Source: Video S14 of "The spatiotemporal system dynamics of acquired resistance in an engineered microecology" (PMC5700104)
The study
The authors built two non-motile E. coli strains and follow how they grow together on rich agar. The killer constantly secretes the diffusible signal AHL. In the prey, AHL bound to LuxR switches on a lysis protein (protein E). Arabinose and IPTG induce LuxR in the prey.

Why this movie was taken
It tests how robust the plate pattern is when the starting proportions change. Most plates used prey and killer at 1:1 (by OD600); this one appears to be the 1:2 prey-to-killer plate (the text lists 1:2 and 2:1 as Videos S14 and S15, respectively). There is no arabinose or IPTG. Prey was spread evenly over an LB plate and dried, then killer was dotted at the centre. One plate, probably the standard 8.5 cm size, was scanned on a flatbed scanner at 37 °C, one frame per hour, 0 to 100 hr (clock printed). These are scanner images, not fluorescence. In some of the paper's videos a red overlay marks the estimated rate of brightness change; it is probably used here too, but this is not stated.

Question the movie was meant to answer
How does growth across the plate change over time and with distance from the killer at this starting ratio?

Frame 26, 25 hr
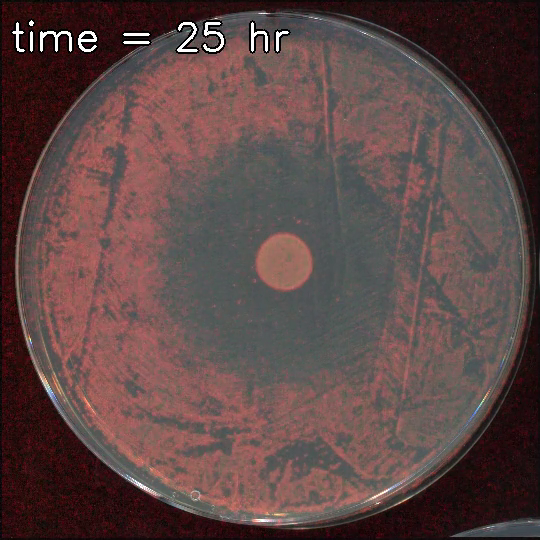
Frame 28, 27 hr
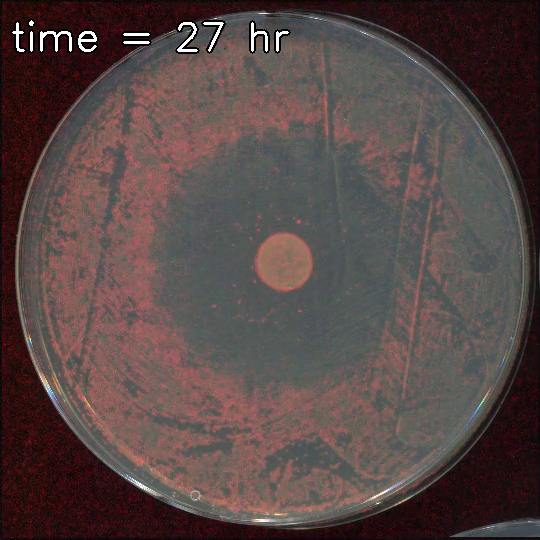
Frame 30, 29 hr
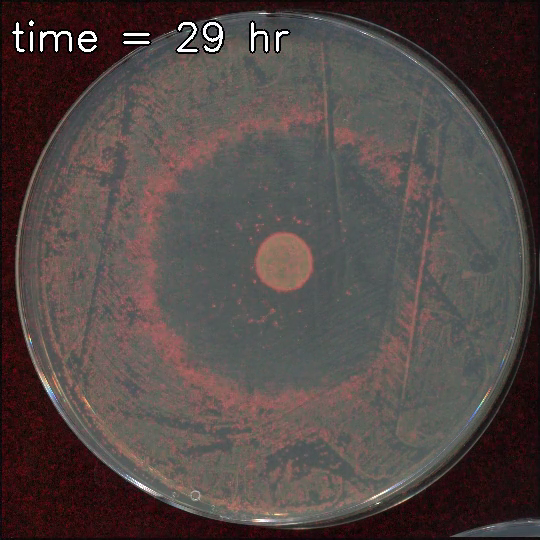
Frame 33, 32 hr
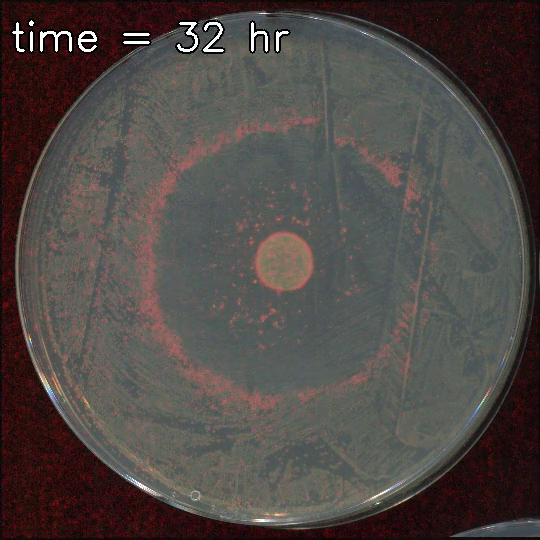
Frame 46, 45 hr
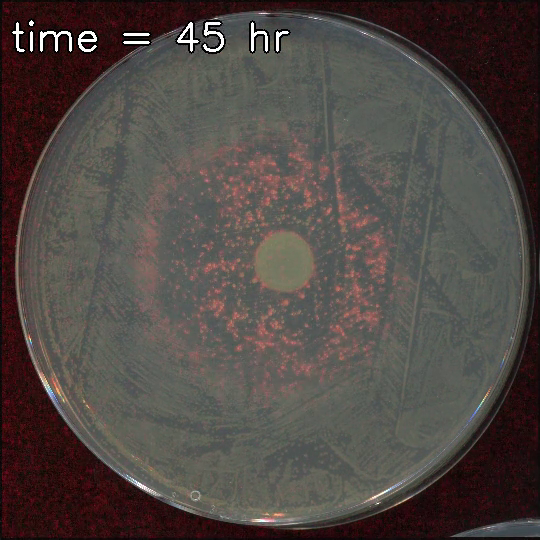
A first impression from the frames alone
An established prey lawn loses density in an outward-moving wave, opposite to the order in which it stopped growing. Seen: after the outer lawn goes nearly silent at about 32 hr, signal returns in patches just outside the border (34 hr) and farther out (37 hr). The scan notes record a drop of about a tenth in brightness there, so this signal marks loss. At 34 hr part of the border shows two bands with a quieter gap, as if a still-growing ring lies beside a newly clearing one. Known: protein E lysis depends on active growth or division, so a starved lawn should resist it. Inference: the earlier run-down began near the plate edge, so time since starvation predicts the opposite order. A signal from the centre, such as AHL reaching weakly active prey, fits better. Lysis products or a pH change spreading from the zone could also do it.

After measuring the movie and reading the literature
Prey lawn thins in a spreading ring
At about 32-36 hours the grown bacterial lawn dims, first in a ring just outside the cleared zone and then both outward and back inward; the paper already reports this kind of loss as an outward "ring of death" and shows that it can also arise with no killer present.

The first reader saw an established prey lawn lose density in an outward wave after about 33 h. What is untested comes first: nothing in these movies measures viability, lysis-gene expression or AHL, so death and its cause are inferred from brightness.

The loss is real. Just outside the arrested zone green brightness climbs to 96.6 at 32 h, falls to 94.1 by 36 h and then recovers, about 15% of the growth gain, while the inner zone is flat. The red overlay is absolute change and so has no sign. It also leaks into green, by up to about 1 level; after correction from the raw half of S4, the drop is still 2.2 levels.

The direction needs correcting. First loss lies 24-31 mm from the killer. From there it runs outward in 8 of 8 sectors and inward in 8 of 8, with or without overlay correction. Loss time does not follow local growth-stop time, so the 'opposite order' is only a coarse radial trend. An AHL front coming from the centre would not give the inward limb.

Other plates partly agree. Signed loss appears in all four other original-prey movies opened. S4 moves outward in 8 of 8 sectors. S15 does not: loss starts far out, and outward travel holds in only 3 of 5 measurable sectors; its inward slope is shallow and fails double correction. S12 shows arcs in the lawn, judged by eye and difference images. Prey alone (S5) makes a wave from an off-centre point at about 65 h, which meets the first reader's own refutation for a killer-only signal. One opened plate of E-disrupted prey (S6) shows no loss wave.

The best reading, inferred, is an E-dependent loss in dense lawn that a killer advances and positions but is not required for. A related PluxI-E circuit lyses at high density without luxR or luxI. Against it, pixel density barely predicts loss time, ignition and densest radius often differ, and E lysis needs septation.

The paper already reports the essentials: the 'ring of death', onset near 30 h, this movie as positive, the prey-only wave and possible causes, with the mechanism left open. Left as new is the two-way timing in one plate, and an S14/S15 difference that the paper calls similar. As a side note, S6 has an unreported outward gain wave centred on the killer. Confirmed, but known.

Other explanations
1. AHL from the centre triggers the loss everywhere as it arrives (about 15%). For: waves begin around killers in S4 and earlier with a killer (S4 about 39-43 h, S14 about 32 h) than without (S5 about 65 h); in S6 a GAIN wave centred on the killer reaches r 177 px at 33.5 h, so some centre-derived effect travels that far. Against: inward limb in S14, far-out first loss in S15, killer-free wave in S5. AHL may still set when and where it starts.
2. Lysis products, pH or oxidative stress as the relay or sole cause (about 15% as sole cause). For: two-way spread; lysate lowers E. coli final density in rich medium (PMC8902688). Against: none measured; no loss wave in E-disrupted prey.
3. Optical change or cell shrinkage without death (about 7%). For: blue falls more (27-49% of gain), plates yellow, and blue also falls in S6 without a loss wave. Cannot be separated from death by brightness.
4. Time since starvation alone (about 2%). Against: growth-stop time does not predict loss time.
5. Drift or overlay artefact (about 1%). Overlay does leak into green, but the drop and S14 directions survive correction and raw S4 shows the wave.

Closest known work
Nearest: PMC5700104, the source (opened): same wave, same movie listed, prey-only and resistant-prey controls, same main reading. Left as new: the signed two-way timing in S14 (one plate) and the S14/S15 difference.
PMC2912849 (opened, passages only): same PluxI-E design lyses at high density without luxR or luxI; liquid, no spatial wave in passages read.
PMC8902688 (opened, passages only): lysate suppresses neighbours; no wave.
PMC7438516 (opened, passages only): dead cells signal survival in swarms; opposite outcome.
PMC7509427, PMC4305986: abstracts only.

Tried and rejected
Global dimming: rejected, inner zone flat. Overlay leakage: real, measured and corrected. Growth-stop time as predictor: rho about 0. Density as predictor: weak. A consistent outward wave on all killer plates: not supported, S15 fails. The whole-movie loss detector caught common-mode dimming in S6 and late noise, so restricted windows were used. Arrival times within about 0.7 h are not resolved. Seven title-and-abstract searches found no independent report of such a lawn wave.

